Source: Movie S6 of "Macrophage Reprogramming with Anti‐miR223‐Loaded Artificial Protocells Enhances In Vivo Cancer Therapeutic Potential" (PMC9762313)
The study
The authors inject artificial protocells (protein-polymer microcapsules about 2 µm across) into zebrafish and test whether they can carry cargo into innate immune cells, with cancer treatment as the long-term aim.

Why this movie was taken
It is part of the pilot work on what happens to protocells placed in the bloodstream, here without anti-miR223 cargo. A living, anaesthetised 2 days post-fertilization Tg(lyz:DsRed) larva, whose neutrophils are fluorescent (shown in blue), received a systemic injection of FITC-labelled protocells (green). Time-lapse confocal imaging starts about 0.5 h after injection. The settings were matched to a companion movie of macrophages. Single panel; the first frame includes a grey transmitted-light view of the tissue, while the last has a black background. The printed clock runs from 0 to 78 min. No scale bar is visible, and the exact protocell dose and frame interval are not stated for this movie.

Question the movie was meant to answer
How do neutrophils and circulating protocells behave relative to each other within the vasculature over this period?

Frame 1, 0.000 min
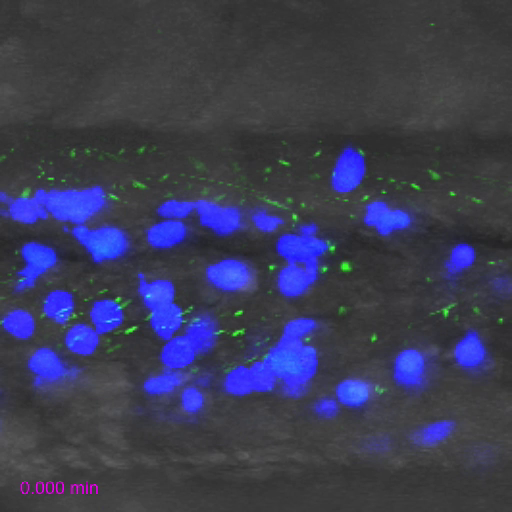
The field is probably the tail's caudal haematopoietic tissue, where blood leaves the caudal artery and returns through a plexus of wide, slow venous channels. At 2 days post-fertilization this niche houses many neutrophils, both between the vessels and along their walls, and the lyz reporter shows over thirty here. Most are rounded, while a few are lobed or extend short projections, as crawling neutrophils do.

About half an hour after injection, many protocells are still circulating. They appear as short dashes aligned in an upper band, probably the artery, and in slanting tracks among the lower neutrophils, probably venous channels; particles carried by flow smear during scanning. Other protocells are compact spots, several beside a neutrophil cluster in mid-tissue, and may already have stuck to endothelium or been captured by unlabelled cells. In other zebrafish work, macrophages and scavenger endothelial cells of the caudal vein clear circulating particles.

The experiment asks whether neutrophils bind or engulf protocells, or simply share the vessels with them. Some dashes overlie neutrophils, but their streaked shape fits protocells flowing past above or below the cell better than internalised cargo. This frame therefore shows proximity and leaves uptake unproven.

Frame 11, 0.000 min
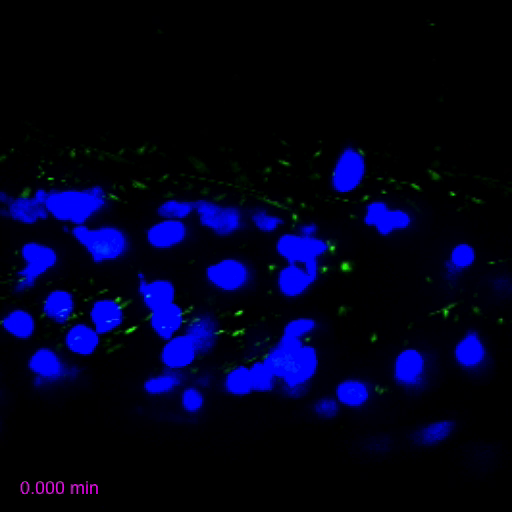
The system has not moved on: the clock still reads 0.000 min, and every neutrophil and protocell holds the position it had before. Only the transmitted-light view has gone, so this is the same instant and the baseline for what follows. Even freely circulating protocells show no displacement, which carries no information about flow or arrest.

Without the tissue background, the pale sheen inside most neutrophils disappears, so it was not protocell cargo. Small FITC signals do remain over a few cells. Most are short dashes in line with the venous tracks, still best read as protocells passing above or below. One compact spot lies over the neutrophil with the thin projection and is a better candidate for binding or uptake, though a single projected view cannot separate that from overlap. The test is whether such a spot stays with its neutrophil as the cell moves.

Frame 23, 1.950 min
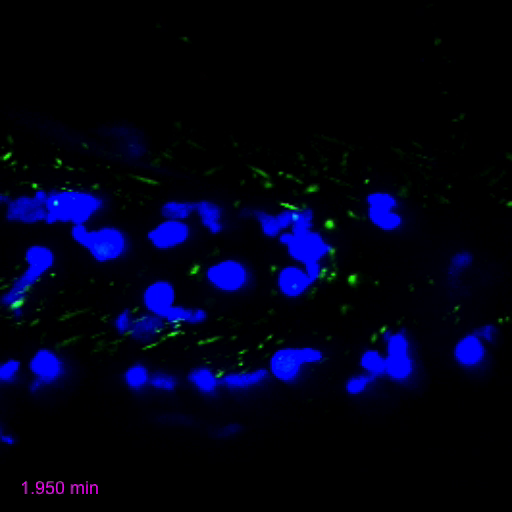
The neutrophils are behaving as two populations. Those between the vessels nearly hold their places and mainly change shape, as tissue-resident or firmly attached cells would. Those overlying the venous tracks are transient: most of the rounded cells there have been displaced or lost within two minutes, and the neutrophil in the presumed artery left within the first 0.65 min. They were probably rolling along or loosely held to endothelium, then carried off by flow.

Protocell dashes form a new pattern at each time point but keep the vessels' alignment, so many protocells still circulate. Several compact spots beside the mid-tissue cluster persist, some shifting slightly, which fits arrest or capture by unlabelled cells.

The spot over the neutrophil with the thin projection did not persist, weakening the earlier case for uptake. One neutrophil has extended a long process toward the venous channel, with a bright protocell signal at its tip. Contact is possible, but chance overlap remains likely.

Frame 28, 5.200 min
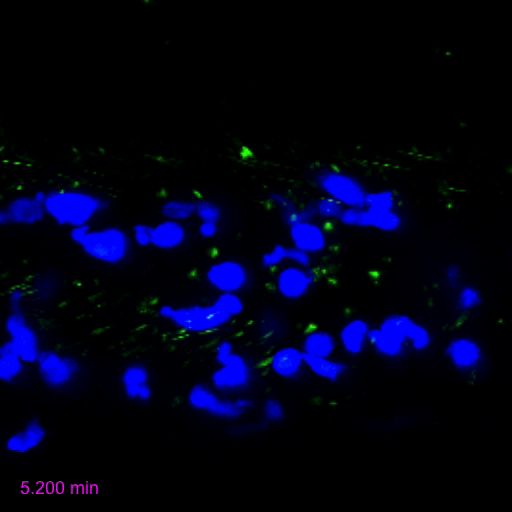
Resident neutrophils are crawling through the niche while others race past in the blood. Beside the presumed venous channel, one neutrophil pours its rounded body through a narrow neck into its forward process within about three minutes, leaving a thin tail. Squeezing through a tight gap does this; it may be crossing the vessel wall, though no endothelium is labelled. The neutrophil with the long process likewise moves its body along that process.

Rounded neutrophils in the channel are replaced between time points, and others streak through the artery, so my earlier "rolling or loosely held" cells are at least as likely to be freely circulating.

The protocell signal at the long process's tip vanished within 0.65 min, supporting chance overlap. Protocell streaks over the squeezing neutrophil keep changing and follow the flow. One compact spot over the mid-tissue cluster holds its place while the neutrophil beneath reshapes, suggesting attachment to something else. Nearby spots persist or drift slowly without neutrophil signal, perhaps inside unlabelled macrophages. Neutrophil uptake remains unproven.

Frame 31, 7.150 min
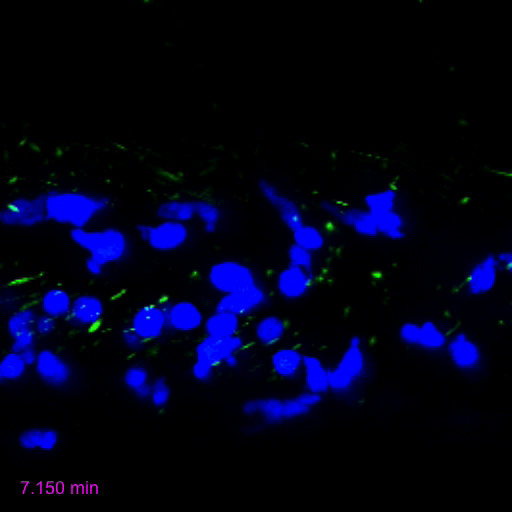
Crawling neutrophils continue to remodel the niche while the blood delivers new ones. The squeezing neutrophil has drawn in its trailing tail and gathered its body beneath a rounded neighbour, completing a forward step; whether it crossed a vessel wall remains unknown. Farther along, two touching neutrophils separate, and in the mid-tissue cluster another neutrophil extends a long process toward the presumed artery, consistent with active migration.

In the channel, one group of rounded neutrophils appears and is gone within 0.65 min, then four more occupy it, supporting free circulation or very brief adhesion. The large neutrophil beside the artery likewise vanished in one step, so it was probably in transit.

Circulating protocells still form changing dashes, some overlying the newly arrived round cells. One compact spot lies over the extending neutrophil process at every time point of this interval. It barely moves, and it has held the same place since the start, before neutrophil signal covered it. A stationary protocell on endothelium or another cell therefore fits best, and uptake remains unproven.

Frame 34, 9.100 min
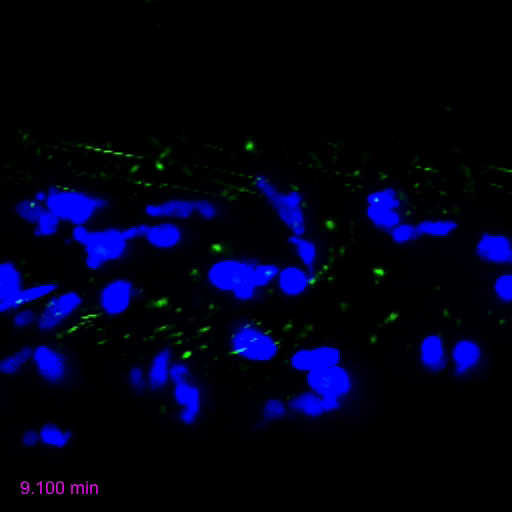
Active crawling and passive transport continue side by side. Beside the artery, one neutrophil withdraws its rear past a neighbour and stretches out on the far side. The mid-tissue cell with the long process shifts most of its bulk toward the artery, leaving a narrow rear portion near a round neighbour, as expected of actomyosin-driven movement through tight spaces. Another neutrophil extends a thin process until it reaches or overlaps its neighbour. In the channel, most rounded neutrophils disappear before new ones arrive; a lobed cell at the edge appears to crawl away from the flow, though its identity across the first step is uncertain.

Protocells still circulate. A compact spot near the mid-tissue neutrophils, already present at 5.20 min, stays for these three time points without neutrophil signal, suggesting arrest on endothelium or capture by an unlabelled cell. The spot over the long process dims at 8.45 min and is gone at 9.10 min as the cell body passes over it, having held its place since the start. It may have been dislodged, picked up and hidden, or lost from focus. A mid-tissue neutrophil's lobe also advances over another compact spot at 8.45 min; that spot had lain bare in the same place since the start, so overlap is the simplest reading and uptake remains unproven.

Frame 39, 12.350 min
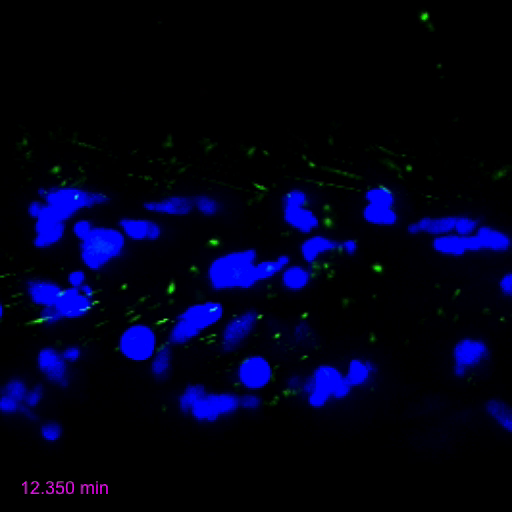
Neutrophils crawling in the niche rearrange over minutes, while those in the blood are replaced within one time step. Below the channel, two neutrophils approach from opposite sides and meet; whether they signal to each other is unknown. Farther along, beside the artery, another pair stretches until the cells lie alongside each other, perhaps following a shared tissue gap. The long-process cell shortens into a compact body at the artery's edge, while its supposed rear portion separates and sends out its own process. That "rear" was therefore probably a second neutrophil.

In the channel, several rounded neutrophils arrive together at 11.05 min and most are gone by 11.70 min. Compact protocell signals overlie some, but the cells leave too soon to separate carried cargo from overlap.

The spot under the mid-tissue neutrophil's lobe persists throughout the interval and stays nearly fixed as the lobe reshapes. Because it occupied this place before the lobe arrived, a protocell held by endothelium or an unlabelled cell fits better than engulfed cargo. Other fixed spots lack neutrophil signal, so much of the arrest or capture probably does not involve neutrophils.

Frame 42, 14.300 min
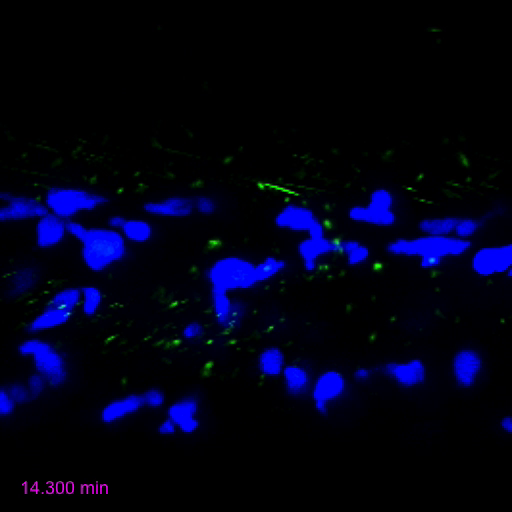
The resident neutrophils keep probing their surroundings while the bloodstream carries others past. From the mid-tissue neutrophil, a process appears at 13.65 min and lengthens toward the venous channel by 14.30 min. This is probably actin-driven protrusion, though a second cell emerging from beneath could look similar. Beside the artery, another neutrophil reaches down to meet or overlap its neighbour. The pair that met below the channel stretches into a thin bridge and appears to separate, so any contact was brief.

A neutrophil crosses the artery as a long streak at 13.65 min and is gone by 14.30 min, as expected of free circulation.

Protocell dashes over the new process follow the channel and fit passing particles. The spot at the mid-tissue neutrophil's opposite lobe persists close to where it lay before the lobe covered it, so overlap remains the simplest reading. A new candidate appears beneath the elongated neutrophil nearer the artery, then lies over a small side bulge, perhaps probing. Persistent spots elsewhere lack neutrophil signal; uptake remains unproven.

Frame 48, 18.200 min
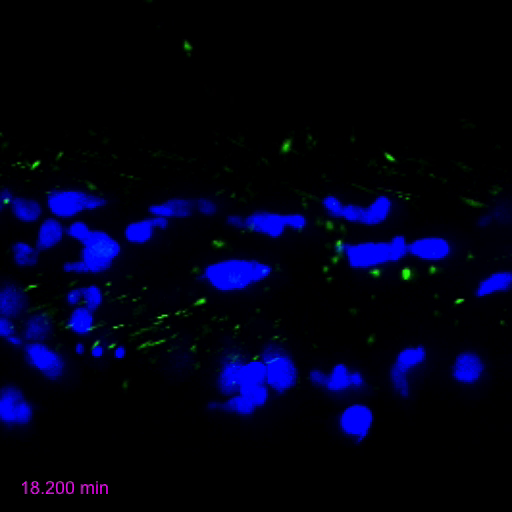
Crawling neutrophils pass protocells without visibly collecting them. Near the artery, one neutrophil withdraws its connection to the cell above and flows through a narrow neck, moving most of its body from one side of a compact protocell cluster to the other. The cluster stays put, with only the cell's thin tail still overlapping it, so its protocells are probably held by endothelium or unlabelled phagocytes. The candidate under the elongated neutrophil nearby did not clearly travel with it either.

The mid-tissue neutrophil's process toward the channel loses its base first, leaves a distal remnant, then is gone by 15.60 min. Retraction would normally draw the tip back, so it was probably a second neutrophil departing, perhaps into the blood. The spot at its opposite lobe keeps its place as the lobe shortens, which again fits a protocell held by something else.

Below the channel, a neutrophil crawls up to join its neighbours, and a larger group has formed by 18.20 min. Several members appeared within one step, suggesting delivery by flow, but no cause for gathering is visible.

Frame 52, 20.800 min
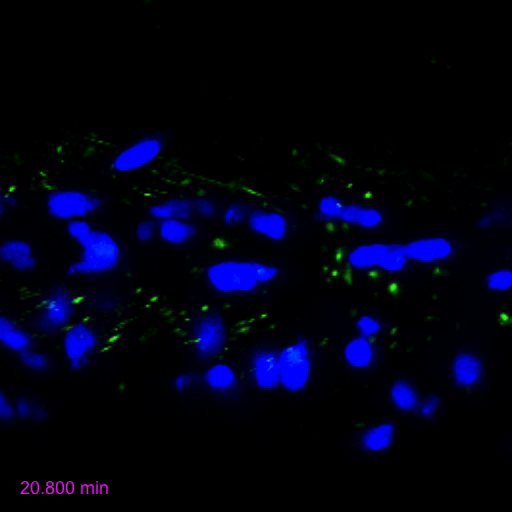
The neutrophil near the artery has now cleared the protocell cluster, carrying no visible protocells away. Its tail no longer overlaps them after 18.85 min, while the cluster largely stays put. One bright compact signal nearby drifts steadily away without neutrophil signal, which fits transport inside an unlabelled mobile phagocyte.

The mid-tissue neutrophil's pointed lobe extends past its spot by 20.15 min, then shortens slightly. The spot shifts far less than the lobe and remains near the place it held before the lobe first covered it, so a protocell held by a neighbouring structure fits better than an internal particle.

Below the channel, the group breaks up: some rounded members vanish within one step, probably carried off by flow, and the rest separate, so the gathering was not a stable cluster. A lobed neutrophil beside it crawls toward the mid-tissue. Near the artery, a smaller neutrophil moves its body into its leading process, leaving a faint remnant behind.

Circulation continues: a large elongated neutrophil appears in the artery only at 20.80 min.

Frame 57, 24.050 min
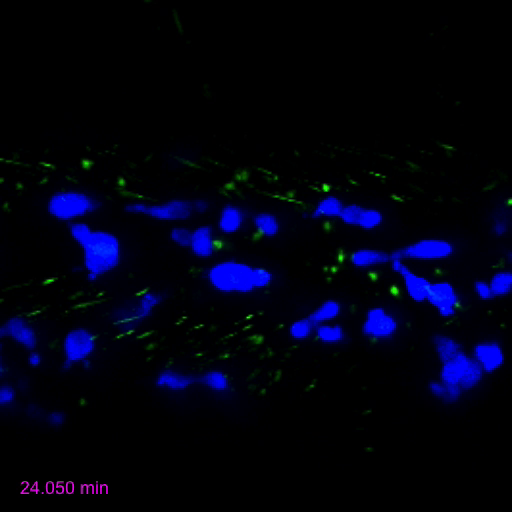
A neutrophil leaves the mid-tissue pair by squeezing through a tight gap. It pushes out a lobe at 21.45 min, extends it past a bright compact protocell spot by 22.10 min, then pours most of its body into the front by 24.05 min, leaving a thin neck. Actomyosin contraction probably drives the body forward. The spot stays put, so close passage again produces no visible pickup; faint FITC signals now at the cell's front are too brief to judge.

Near the artery, another neutrophil shifts its body until it abuts a persistent protocell signal. This makes contact possible, but the signal remains mostly outside the cell. The long-followed spot still overlies the mid-tissue neutrophil as its pointed lobe rounds up.

Below, a two-lobed neutrophil gathers upward into one compact body, and several others converge into an irregular cluster, this time partly by crawling. Circulation continues: the arterial neutrophil is gone by 21.45 min, and another cell appears only then. Protocell dashes still trace the vessels.

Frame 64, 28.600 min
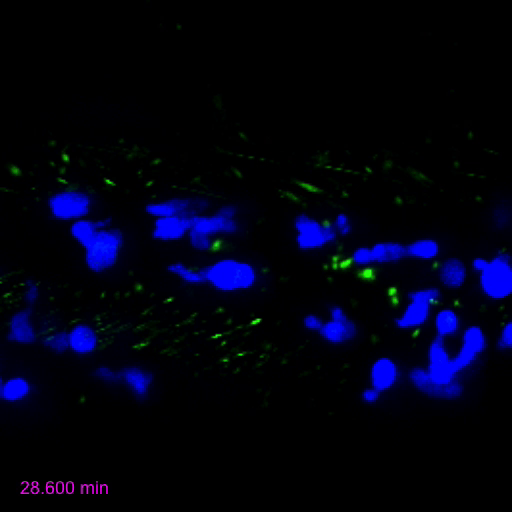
Neutrophils again touch protocells and move on, while much of the retained FITC signal seems to belong to unlabelled cells. In mid-tissue, scattered spots give way by 24.70 min to a brighter cluster that tightens by 25.35 min, persisting against the end of an elongated neutrophil without clearly entering it. Gathering and reshaping at this speed fits a mobile macrophage carrying several protocells, though no marker shows one.

Near the artery, a neutrophil draws upward from the spot it abutted, leaving the spot behind. Farther along, others crawl down around another fixed spot, which now sits in a notch at their edge. The mid-tissue neutrophil withdraws its lobe by 26.00 min and uncovers the long-followed spot, which then stays outside the cell. After about 17 minutes of overlap, the cell has left it behind, so the association was not uptake. The cell's new thin process toward the channel may be partly a second neutrophil.

Below, a rounded neutrophil stretches and crawls away, while the irregular cluster loosens into elongated cells. One neutrophil streaks through the artery at 24.70 min only, so circulation continues.

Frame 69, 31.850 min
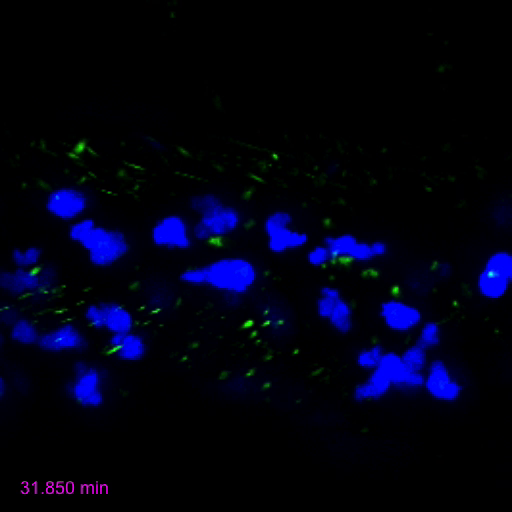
Neutrophils crawl up to, across and away from retained protocells without visibly emptying those deposits. The elongated neutrophil contracts at 30.55 min, then extends along the mid-tissue protocell cluster until its front lies beyond it. The cluster holds its place, so endothelium or a now-stationary unlabelled phagocyte may hold it. A bright neighbouring deposit dims and flattens by 29.90 min, perhaps through reshaping or a change in depth.

Near the artery, the notched neutrophil crawls away, leaving its spot behind. Another briefly overlaps the lower of two spots at 29.90 min; that spot then disappears, but no clear signal remains inside the cell. A stronger uptake candidate is the signal over the large neutrophil farther along, present at 31.20 and 31.85 min.

The mid-tissue neutrophil's process becomes a continuous tapered tail, so it probably belonged to that cell rather than a second one. Below, neutrophils merge into a group that begins to spread again. Single rounded neutrophils appear in the channel at 29.25 and 30.55 min and vanish within one step, showing continued circulation.

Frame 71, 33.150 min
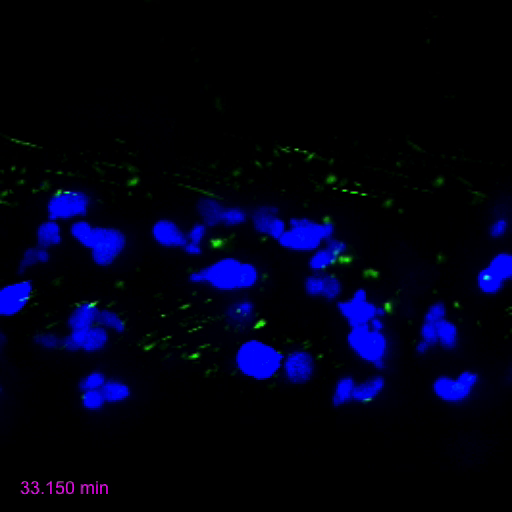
The neutrophil group below the channel breaks apart as its members crawl off separately. By 32.50 min one has rounded into a large body and another has spread away trailing a tail, so this gathering was again temporary. A neutrophil above meets the large cell by 33.15 min. The spot it had been beside shifts the same way and ends near its edge, so tethering is possible, but an unlabelled mobile phagocyte is equally plausible.

At the mid-tissue cluster, the elongated neutrophil appears to draw its bulk back, leaving a thin process among fine FITC specks while another cell moves in above. The brighter deposits stay in place.

The large neutrophil farther along gives the strongest uptake evidence so far: its signal persists and stays within the lower lobe as that lobe shrinks, although a surface-bound or overlying protocell would look similar.

Two large round neutrophils enter the channel by 32.50 min. Two round cells occupy it farther along at 33.15 min, either slow rollers or replacements.

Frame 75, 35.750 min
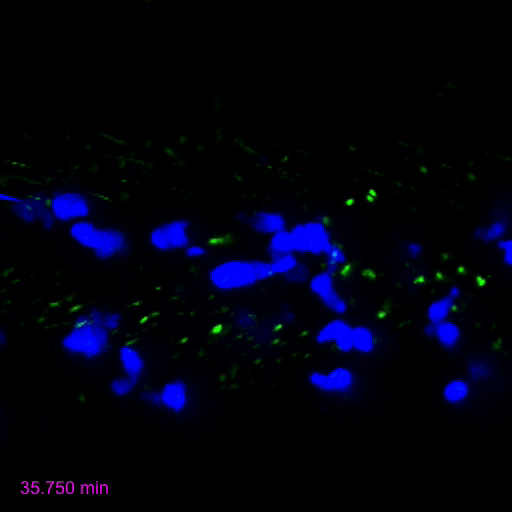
The strongest case for neutrophil uptake now fails its test. The large neutrophil farther along mostly leaves the field by 33.80 min and its FITC spot stays behind, bare. A large cell covers the place at 34.45 min, then withdraws, and the spot is bare again from 35.10 min, almost fixed throughout. My earlier reading of cargo held within its lobe was therefore probably overlap with a protocell held elsewhere.

The mid-tissue neutrophil loses its tail, rounds up, then sends a process out from the opposite side by 35.10 min, toward a neighbour descending from above; this looks like repolarisation. The process covers a faint spot that was already there. At the fixed protocell cluster, one neutrophil withdraws and a slender process returns, leaving a bright spot overlapping it at 35.75 min, too recent to judge.

Compact spots gather and rearrange nearby without strong neutrophil signal, perhaps in unlabelled phagocytes. The two round channel neutrophils vanish within one step, and a teardrop-shaped one appears only at 34.45 min, confirming rapid transit.

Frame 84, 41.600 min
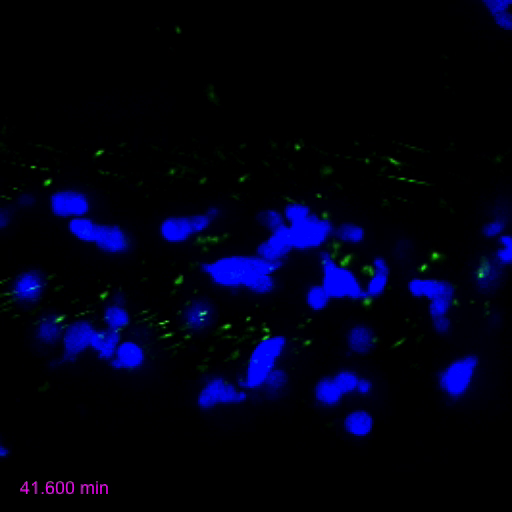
Neutrophils crawl from the niche both toward the flow and up to the retained protocells, again with no visible clearance. Below mid-tissue, one neutrophil draws out from 38.35 min, moves across to the edge of the venous channel, and is a turned, spindle-shaped cell by 41.60 min, as expected of actin-led migration.

At the fixed cluster, the slender neutrophil process lies along the FITC signal until about 38.35 min, then disappears; the neighbouring deposits stay, so this association was brief. A larger neutrophil then gathers beneath the cluster, spreads, and by 41.60 min sends a process up among the deposits while a second cell lies alongside. Contact is likely, but the protocells still appear outside. Because faint neutrophil signal linked this cell to the mid-tissue neutrophil's process, that "repolarisation" may partly have been a second cell passing.

Two large round channel neutrophils and one arterial cell appear only at 37.05 min, so circulation continues. FITC over a round channel cell at 41.60 min is too brief to judge.

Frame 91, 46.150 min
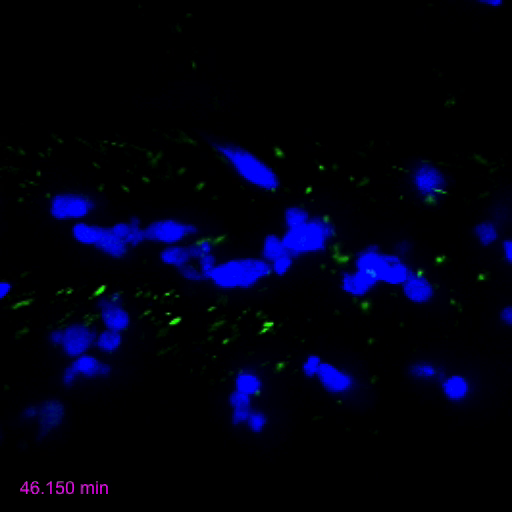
Two neutrophils converge on the fixed protocell cluster, giving a new but ambiguous uptake candidate. The lower cell withdraws the process it had sent among the deposits while the slender one spreads over one compact spot by 42.90 min. That spot remains over neutrophil signal through 46.15 min, so sustained contact is likely. However, it hardly leaves the place it held before the cells arrived, and neighbouring deposits also remain. Neutrophils crawling over a protocell held by endothelium or an unlabelled phagocyte would look the same; the test is whether it leaves with them.

The spindle-shaped neutrophil at the channel's edge rounds up and draws back toward its neighbour, so it did not enter the flow. Farther along, another pushes out a thin process by 44.85 min that broadens into a lobe, as expected of actin-driven protrusion.

Groups of large neutrophils occupy the channel at 42.25 and 44.85 min and are gone one step later. The FITC-bearing round cell noted earlier also passes on, leaving cargo and overlap unresolved.

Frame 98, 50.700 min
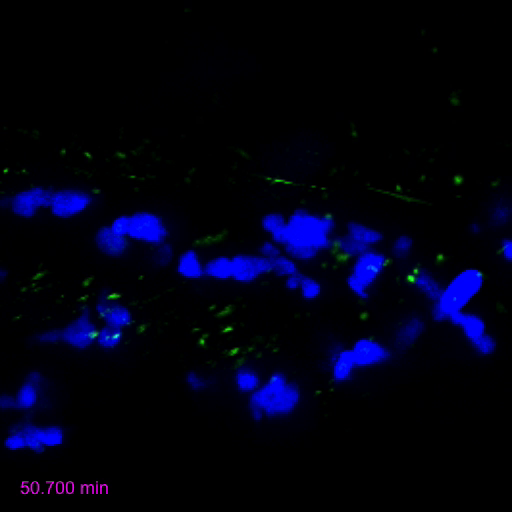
A neutrophil engages protocells and then leaves without them. A bright FITC deposit appears over the round cell beside the fixed cluster at 47.45 min, next to a compact spot that was already there. Irregular neutrophil lobes stay around both through 49.40 min, and the bright deposit changes shape and shifts. The neutrophil signal then draws into a long process away from them, leaving two bright spots outside it by 50.70 min. Brief adhesion without engulfment would fit, as would protocells held by endothelium or an unlabelled phagocyte. A second neutrophil may form part of that process.

The earlier candidate lasts longer: its neighbour separates, yet its spot stays over the remaining compact neutrophil, now for about eight minutes. However, the spot still lies where a deposit sat uncovered for some fifteen minutes before the cell arrived, so overlap is at least as likely as binding, and the leave-together test is still unmet.

Below, one neutrophil crawls into the lower group, and another spreads and advances toward mid-tissue. The arterial cell is gone by 46.80 min, and several round channel neutrophils present at 47.45 min are gone by 48.75 min, consistent with transit. A large, smooth elongated neutrophil seen only at 50.70 min probably arrived by flow.

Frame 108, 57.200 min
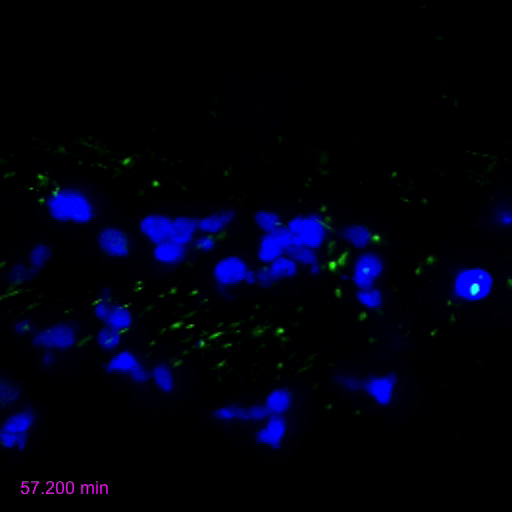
Neutrophils still leave most protocells behind, and the two most striking overlaps both have weaknesses. The compact neutrophil near the fixed cluster keeps its spot for about 14 minutes in all, even as the cell rounds up and its surroundings change. Yet the spot remains where an uncovered deposit sat before the cell came, so binding is possible but a protocell held beneath or above it fits as well. At the far end of the niche, a large round neutrophil at 57.20 min has a bright FITC signal enclosed by its outline. A neutrophil occupied that place for several preceding time points without this signal, so engulfed cargo would have had to appear within 0.65 min; a particle passing over the cell is more likely.

The fixed cluster gains a bright deposit at 53.95 min with no neutrophil signal over it, so protocells are still being captured there, probably by an unlabelled cell. Just above the compact cell, another bright deposit appears at 52.65 min; neutrophil signal reaches past it by 53.95 min, then withdraws, leaving it at the edge. Again, contact brings no visible capture.

Below the channel, neutrophils form a chain by 52.65 min, then one separates by 55.25 min and crawls away, trailing a tail. Neutrophils seen only at 52.00 min in the artery and channel show that circulation continues.

